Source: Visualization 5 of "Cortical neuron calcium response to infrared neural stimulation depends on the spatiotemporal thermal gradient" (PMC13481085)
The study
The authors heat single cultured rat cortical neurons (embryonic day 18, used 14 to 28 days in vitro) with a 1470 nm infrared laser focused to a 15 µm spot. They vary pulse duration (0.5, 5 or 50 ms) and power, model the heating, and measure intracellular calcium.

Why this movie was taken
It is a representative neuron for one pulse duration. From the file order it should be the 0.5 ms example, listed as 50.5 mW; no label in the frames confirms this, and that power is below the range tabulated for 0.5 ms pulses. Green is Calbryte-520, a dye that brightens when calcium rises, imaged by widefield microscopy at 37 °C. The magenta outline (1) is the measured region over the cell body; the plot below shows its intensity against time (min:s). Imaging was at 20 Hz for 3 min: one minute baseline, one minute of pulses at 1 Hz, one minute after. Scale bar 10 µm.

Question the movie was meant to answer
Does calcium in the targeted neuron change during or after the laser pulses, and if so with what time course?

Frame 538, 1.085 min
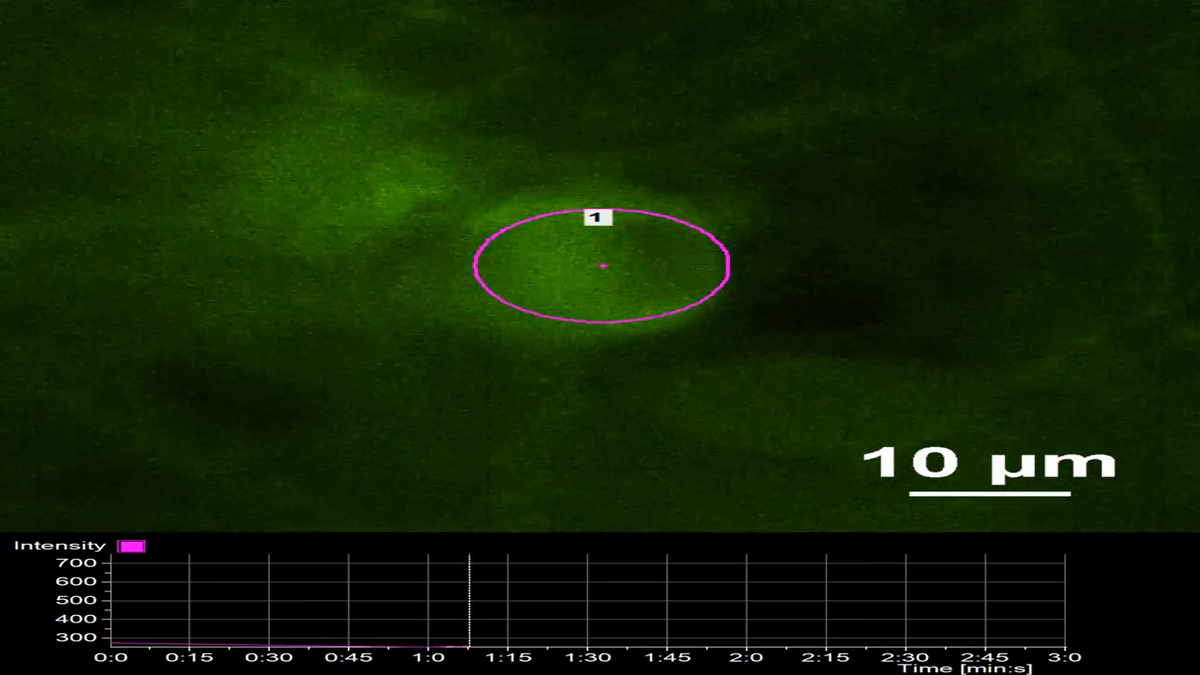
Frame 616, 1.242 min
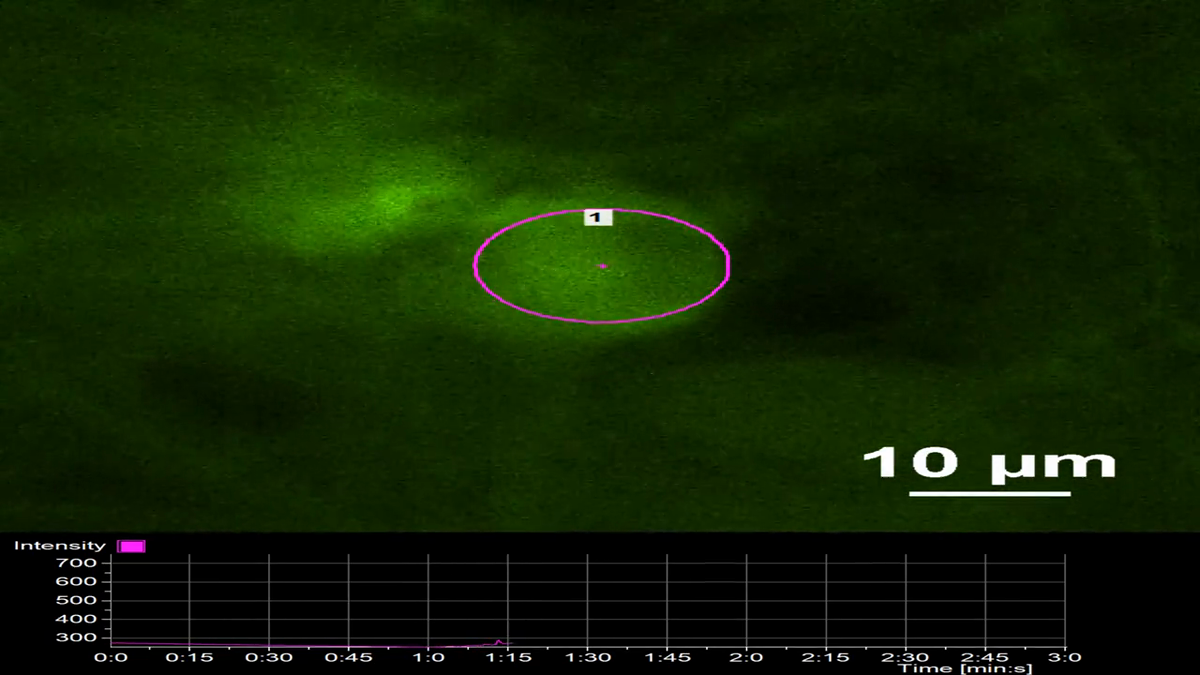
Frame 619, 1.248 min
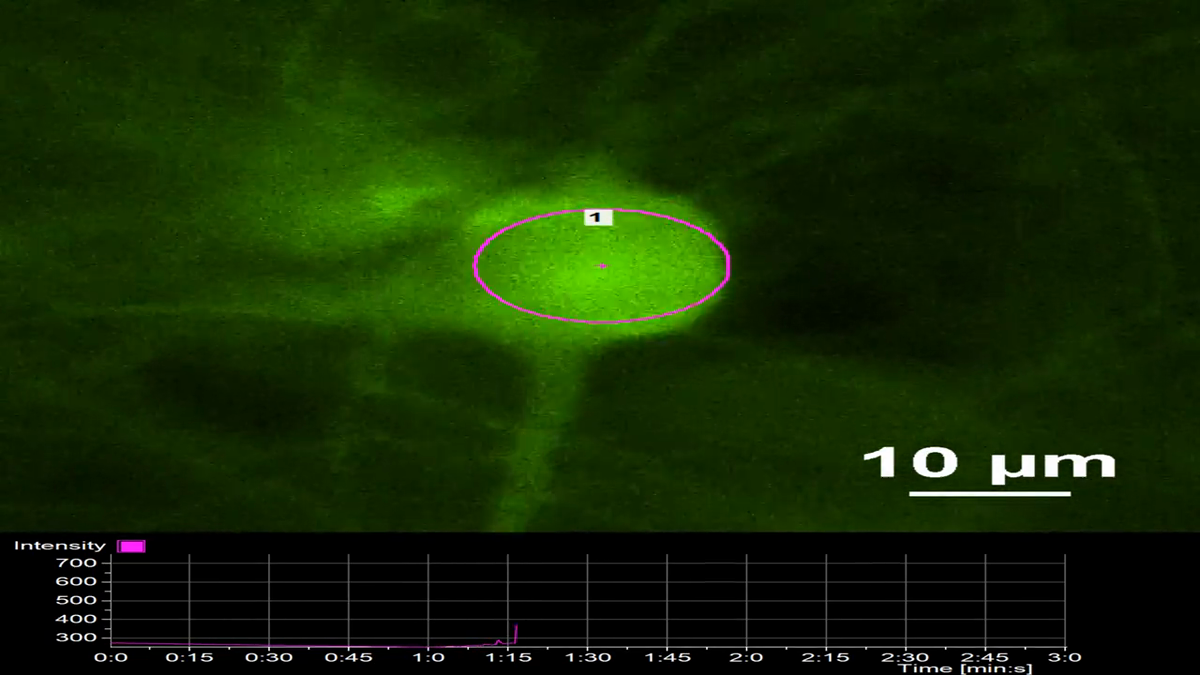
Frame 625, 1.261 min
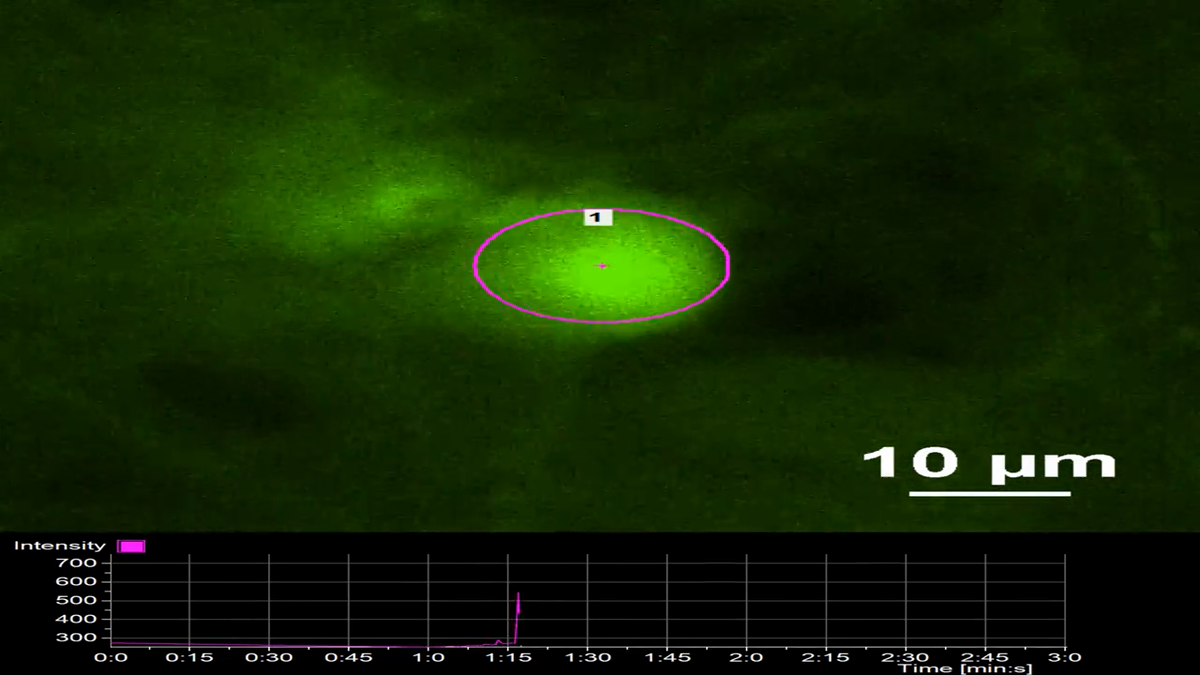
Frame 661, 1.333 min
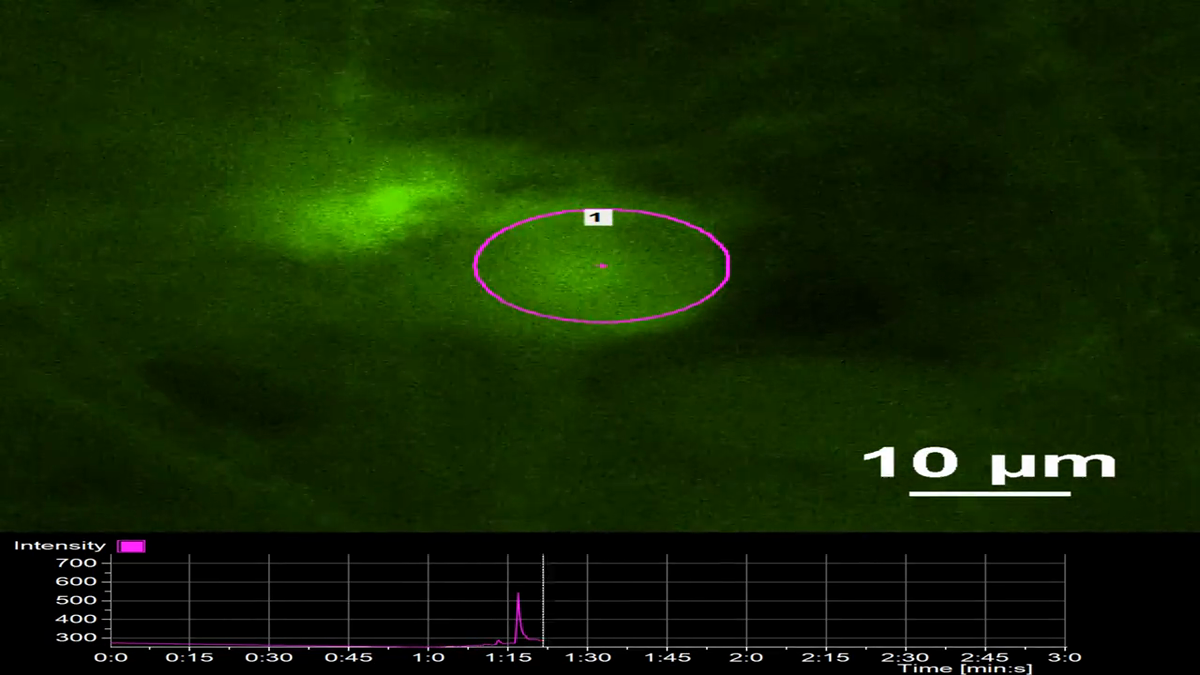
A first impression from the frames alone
A slow calcium ramp starts when pulses are due and precedes firing by many seconds, with no visible step per pulse. Seen: Calbryte-520 drifts down for a minute, reverses within a couple of seconds of 1:00, and the first whole-cell burst comes about 16 s later. After that burst clears, the signal creeps from about 290 to 325 over roughly 20 s before firing resumes at 1:40. Known: a 0.5 ms pulse in a 15 µm spot should cool well within a second, so temperature is unlikely to add up much from pulse to pulse. Inference: the cell may integrate pulses through something slower than heat, such as store release, a heat-opened or poration-like leak that outlasts each pulse, or slow depolarisation. The two bursts start from different levels (about 270 and 325), so somatic calcium itself is probably not the trigger variable.

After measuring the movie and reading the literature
Slow calcium rise precedes firing during laser pulses
Once heat pulses are due, calcium in the middle of this one neuron creeps up for about 15 seconds before the cell first fires; the paper already reports this slow rise, but not that it is concentrated at the middle of the cell body, which we saw in all three neurons filmed.

Three limits come first. Whether calcium rises in a step with each pulse cannot be judged: only one frame in three is available and a staircase added to the trace went unseen. The onset is known only to about three seconds. There is no sham, no drug and no laser log, so cause and mechanism are untested in this cell.

What is seen: in the baseline minute the neuron produces no whole-cell transient and its dye fades with the background. Close to 1:00 the middle of the soma begins to brighten while the background keeps fading, without focus or position change. A small core-only transient follows at 70.9 s and the first whole-cell burst at 74.9 s. After the burst, calcium climbs for about 20 s more before firing resumes at 98 s. That is one cell of one at 0.5 ms.

The rise has a shape of its own. In all three neurons filmed it is strongest at the centre of the measured region and small or absent 6 to 7.5 um out. In the two other cells, transients before the pulses cover the soma evenly. Weak firing would be expected to look like those transients, so it is an unlikely source. Local release from stores accumulating between pulses fits best (about 0.55); a leak that outlasts each pulse is close behind (about 0.3), since the signal never returns to baseline and my estimate of the total response cannot place the cell safely below the damage line.

Cell-specificity is less secure: in the 50 ms movie neighbours also gain signal relative to the expected fade. Here, an adjacent cell of unknown type brightens in a slow wave moving away from the target, about four seconds after the target starts and ten before its burst. With only two bursts and an active neighbour, the reader's conclusion that somatic calcium is not the trigger is not supported.

The ramp is the paper's headline result: the abstract names basal increases, Figs 1E, 6A and S2 plot them, and calcium-free and BAPTA data point partly to internal sources. Modelled cooling in under a millisecond backs the reader's point about heat. The nearest other paper opened is PMC11437012, where similar accumulation in spinal neurons needs firing.

One mismatch matters: the text cites this movie for absent 0.5 ms spiking, yet transients go from none to about fourteen. Left as new are the focal shape (three of three cells), and the lag and neighbour wave (one cell each).

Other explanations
1. Heat-opened leak or nanopores outlasting each pulse (about 0.3). For: focal rise; signal still about 337 at the end against a baseline median of 259; the paper raises nanopores. Estimated AUC is 381, 621 or 1,671 for camera offsets of 0, 100 or 200 against a damage line near 1,500 read from Fig. 4C, so a damaged cell is not excluded. Against: rise without external calcium in the paper.
2. Slow depolarisation or weak firing (about 0.08). For: TTX blocks a similar cumulative rise in spinal neurons. Against: baseline transients spread evenly over the soma in 2 of 2 cells that had them, while the rise is focal in 3 of 3.
3. Neighbour's light or transmitter (about 0.05 for the ramp; open for the burst). For: neighbour is up before the burst and peaks near 71 s, with the 70.9 s core transient. Against: core leads it by about 4 s and is separately centred.
4. Focus, lamp, bath or bleaching curvature, or coincidence (about 0.02). For: fitted break slightly before 1:00. Against: fading backgrounds, stable image, 3 of 3 cells turning near 1:00.

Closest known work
PMC13481085 (source, opened): reports and plots the same slow basal rise and its dissociation from spiking. Left over: focal shape, lag, neighbour wave.
PMC11437012 (opened), nearest other paper: 1470 nm pulse trains give a slow cumulative rise in spinal neuron somata tied to increasing firing, blocked by TTX; astrocyte wave about 52 um/s. Differs: 200 Hz trains, wide beam, firing-dependent, wave about 20 times faster.
PMC13557455 (opened): infrared exposure of cortical cultures gives a basal somatic rise in reactive neurons, separate from spine transients. Differs: 360 um spot, 1875 nm.
PMC8105372 (opened): cortical responses in vivo appear immediate and confined to illumination.
PMC9393153 and PMC9371657 (abstracts only): temporal summation of 1475 nm heat pulses; heat pulses releasing calcium through RyR1.

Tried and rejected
1 Hz folding: null here, but it missed an injected staircase and barely saw an injected transient, so the null does not count; it did detect pulses in the 50 ms movie (0.0167 against 0.0015 before). It found nothing clear in the 5 ms movie. Dating pulses from brief core dips: 8 of 39 frames at 60-74.5 s and 2 of 135 before, but also 8 of 63 after pulses, so unusable. AUC from checks was contaminated by legend pixels and replaced. Neighbour spill-over as the ramp's source was rejected on timing and position. My earlier worry that soma thickness alone makes any signal look central was tested and did not hold for baseline transients.

